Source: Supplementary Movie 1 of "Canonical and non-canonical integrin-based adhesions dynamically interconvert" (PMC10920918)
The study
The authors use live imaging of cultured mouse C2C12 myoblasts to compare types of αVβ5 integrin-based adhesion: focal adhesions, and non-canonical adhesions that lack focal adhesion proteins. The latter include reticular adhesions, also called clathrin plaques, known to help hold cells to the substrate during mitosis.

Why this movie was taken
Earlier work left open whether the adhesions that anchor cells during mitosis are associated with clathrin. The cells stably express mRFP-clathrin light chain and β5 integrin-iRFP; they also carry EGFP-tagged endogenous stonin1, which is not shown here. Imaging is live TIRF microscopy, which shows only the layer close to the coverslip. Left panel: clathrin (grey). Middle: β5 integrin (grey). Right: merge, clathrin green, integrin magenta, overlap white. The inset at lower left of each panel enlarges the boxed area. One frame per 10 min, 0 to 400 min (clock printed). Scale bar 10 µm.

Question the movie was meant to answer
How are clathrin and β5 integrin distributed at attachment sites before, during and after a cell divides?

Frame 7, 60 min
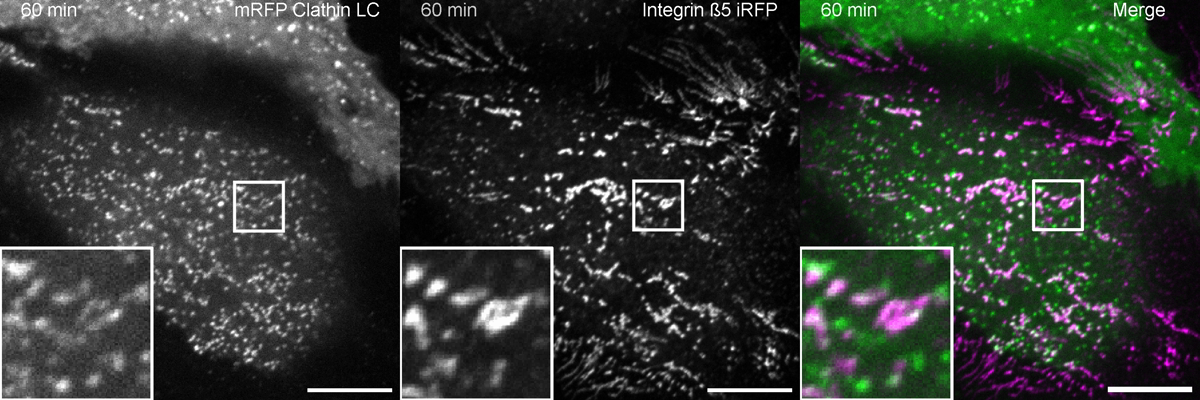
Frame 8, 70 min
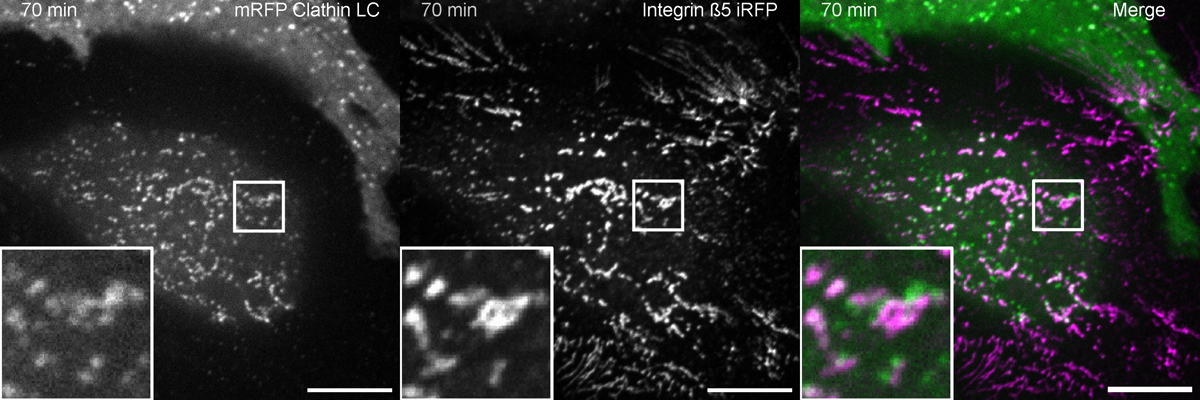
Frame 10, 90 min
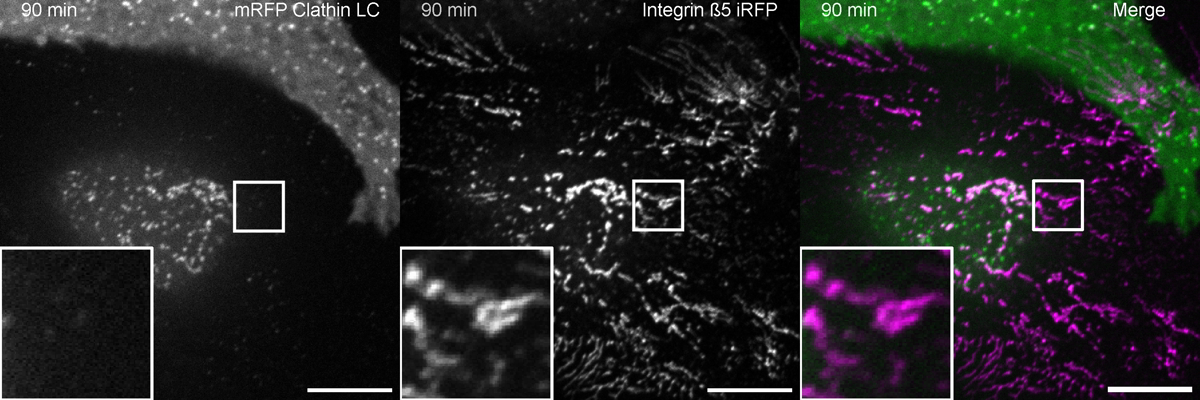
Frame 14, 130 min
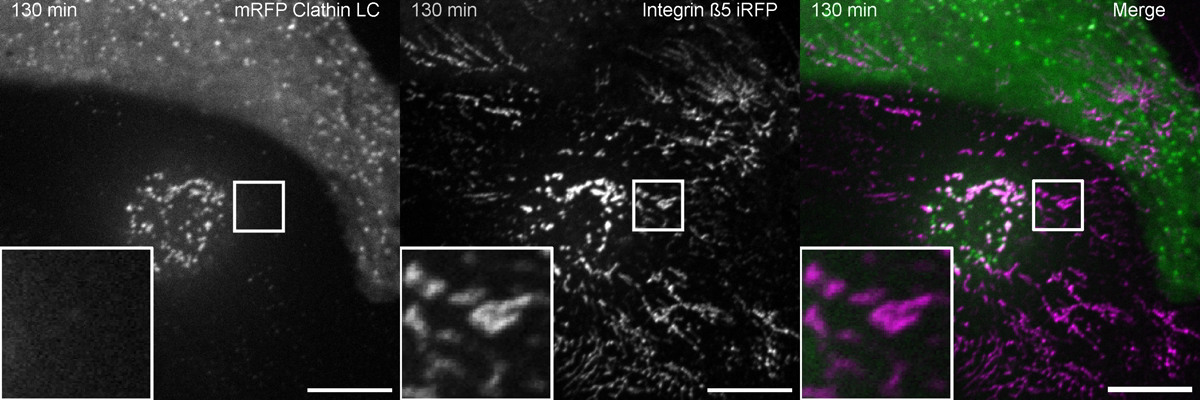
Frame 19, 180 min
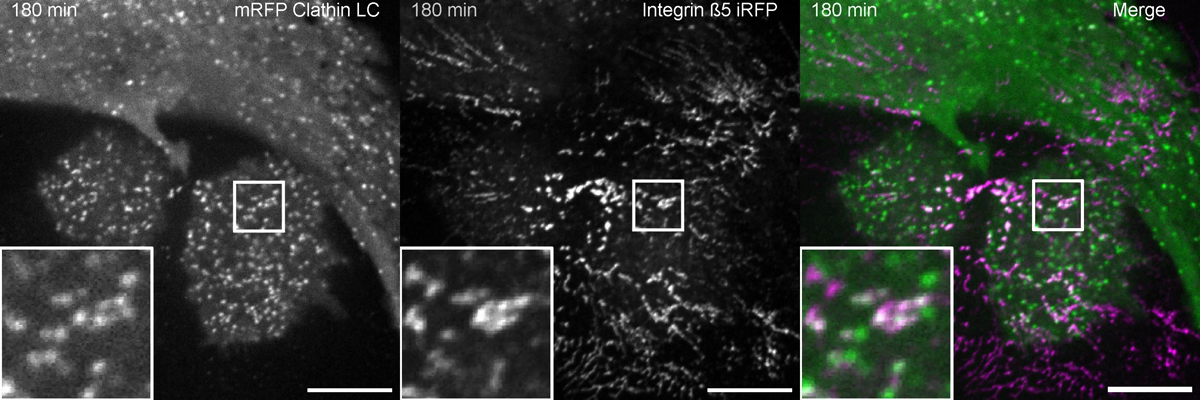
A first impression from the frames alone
Β5 integrin sites are stripped of clathrin as the cell body leaves, persist bare for about 1.5 h or longer, and are recoated in place by a daughter. Seen: the inset cluster is coated at 40-70 min and bare at 90 min. It stays at the same place through 160 min, gains a clathrin patch at 170 min and is lined by 180 min. Other sites follow when daughter membrane reaches them, some within one 10-min frame and some over tens of minutes. Known: flat clathrin lattices are usually treated as part of the reticular adhesion. Inference: the integrin site and its coat are separable modules. A clathrin-free, ligand-bound β5 state may bridge division and template the next plaque. The background does not say whether mitotic sites are clathrin-associated, and here both states coexist in one mitotic cell.

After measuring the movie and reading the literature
Integrin anchors lose, then regain, clathrin through division
When a cultured mouse muscle-precursor cell rounds up to divide, most of the integrin anchor spots it leaves around itself lose their clathrin but stay in place, and clathrin returns to many of them when a daughter cell spreads back, as the source paper already reports for this same cell.

What cannot be tested comes first. With one frame per 10 min, no membrane marker and no photoconversion, this movie cannot say why clathrin leaves, or whether the same β5 molecules guide its return.

What is seen is clear, in one dividing cell. The mother's β5 clusters mostly carry clathrin. As she rounds, only a central patch stays attached and coated. Outside it, 70 of 80 previously coated clusters were bare at 100-150 min, 7 kept weak clathrin, and β5 held a median 82% of its contrast. The boxed cluster was bare from 90 to 160 min and coated again by 180, without moving. Late in the movie 60 of 74 sites assigned to the daughters carried clathrin, against 0 of 8 uncovered sites. Shifted positions stayed negative, so this is not chance overlap.

Several measurements limit the story. Of the 80 sites, 22 did not regain half their clathrin; among daughter-assigned sites 19 of 74 did not. β5 brightens on recoating, so new integrin may be added. Clathrin and cell cover vanish in the same frame at 56 of 80 sites, so simple retreat of cytoplasm explains the loss as well as regulated uncoating. The central arch was not stripped with the rest; it only dipped at 160-170 min. Separable scaffold and coat is therefore supported in this cell; a ligand-bound template is inferred.

The paper already reports this, from the same cell: retention in the attached area, loss outside, return only with the daughters (Fig. 3e,f), and a repeat with endogenous β5 (Supplementary Fig. 7). The nearest other paper opened, PMC10225744, shows that clathrin lattices are needed to establish such adhesions, not that established ones persist without them.

One small residue was not found in print. A neighbouring cell crept over some of the bare sites, and its clathrin mostly did not gather there: at 13 upper-left sites contrast stayed near zero for 150 min. The check was mixed. Automatic segmentation gave 10 of 25 coated; by eye, 9 of those 10 lie on the daughter's side of the seam, leaving 1 of about 16. With one neighbour, sparser puncta, fading β5 and a post hoc boundary, this is a lead. It fits the need for membrane continuity that a reviewer raised, but a height difference would look the same. Mixed cultures with separately coloured clathrin and a membrane marker would decide.

Real, already reported, low novelty.

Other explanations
1. Clathrin goes because retracting cytoplasm leaves, not by regulated uncoating. For: same-frame loss at 56 of 80. Against: clathrin loss precedes cover loss at 17 of 80, but with 10 min frames and a threshold this is weak. About 0.6; undecided. Separately, clathrin remaining on fibres just above the TIRF layer: β5 at the same sites stays visible; about 0.05.
2. Chance overlap on return. For: dense puncta, 6-8 per 1000 px. Against: on-site clathrin exceeds shifted positions; 0.74 of daughter sites v 0.13 of random positions pass a common threshold. 0.02.
3. Bleaching, drift or display scaling. Against: neighbour and attached area stay bright, drift at most 0.25 px, signal returns. 0.01.
4. New β5 inserted at old places. For: β5 brightens on recoating. Against: fixed shape, β5 visible throughout, low FRAP recovery in the paper. Main cause 0.1; a contribution is possible.
5. Bleed-through from β5. Against: β5 bright with clathrin at background. 0.01.

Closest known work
Nearest: PMC10920918 (source, opened). Same cell, same loss in external sites, retention in the attached area and return with the daughters. Left over: the counts (70 of 80 bare; 60 of 74 daughter-assigned sites coated late), the lags, and the neighbour comparison.
PMC10225744 (opened by keyword twice): U2OS cells after Cilengitide washout; flat clathrin lattices are needed to stabilise and grow β5 clusters, and clusters not stabilised disassemble. It concerns formation; here established clusters persist bare through mitosis.
PMC9234671 (opened by keyword): discusses β5 in lattices and cites Lock et al. 2018 for vinculin-free β5 in retraction fibres; no strip-and-recoat in the passages returned.
PMC13400153 (opened by keyword): mitotic clathrin review; nothing relevant returned.
Search abstracts only, not opened: PMC6148028, PMC10104879, PMC9106588, PMC7614879.

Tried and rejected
Drift, bleaching, bleed-through and chance overlap: tested and rejected. "All sites are stripped": 7 of 80 kept weak signal. "All sites are recoated": 22 of 80 did not regain half, 19 of 74 among daughter-assigned sites. "The arch is stripped like the inset": it stays coated to about 150 min. "Any overlying cell recoats the sites": not supported, but the automatic test was mixed because the cell boundary was misplaced. Whether clathrin leaves before the membrane: unresolved at 10 min per frame. Searches for recoating of another cell's integrin remnants found no match.

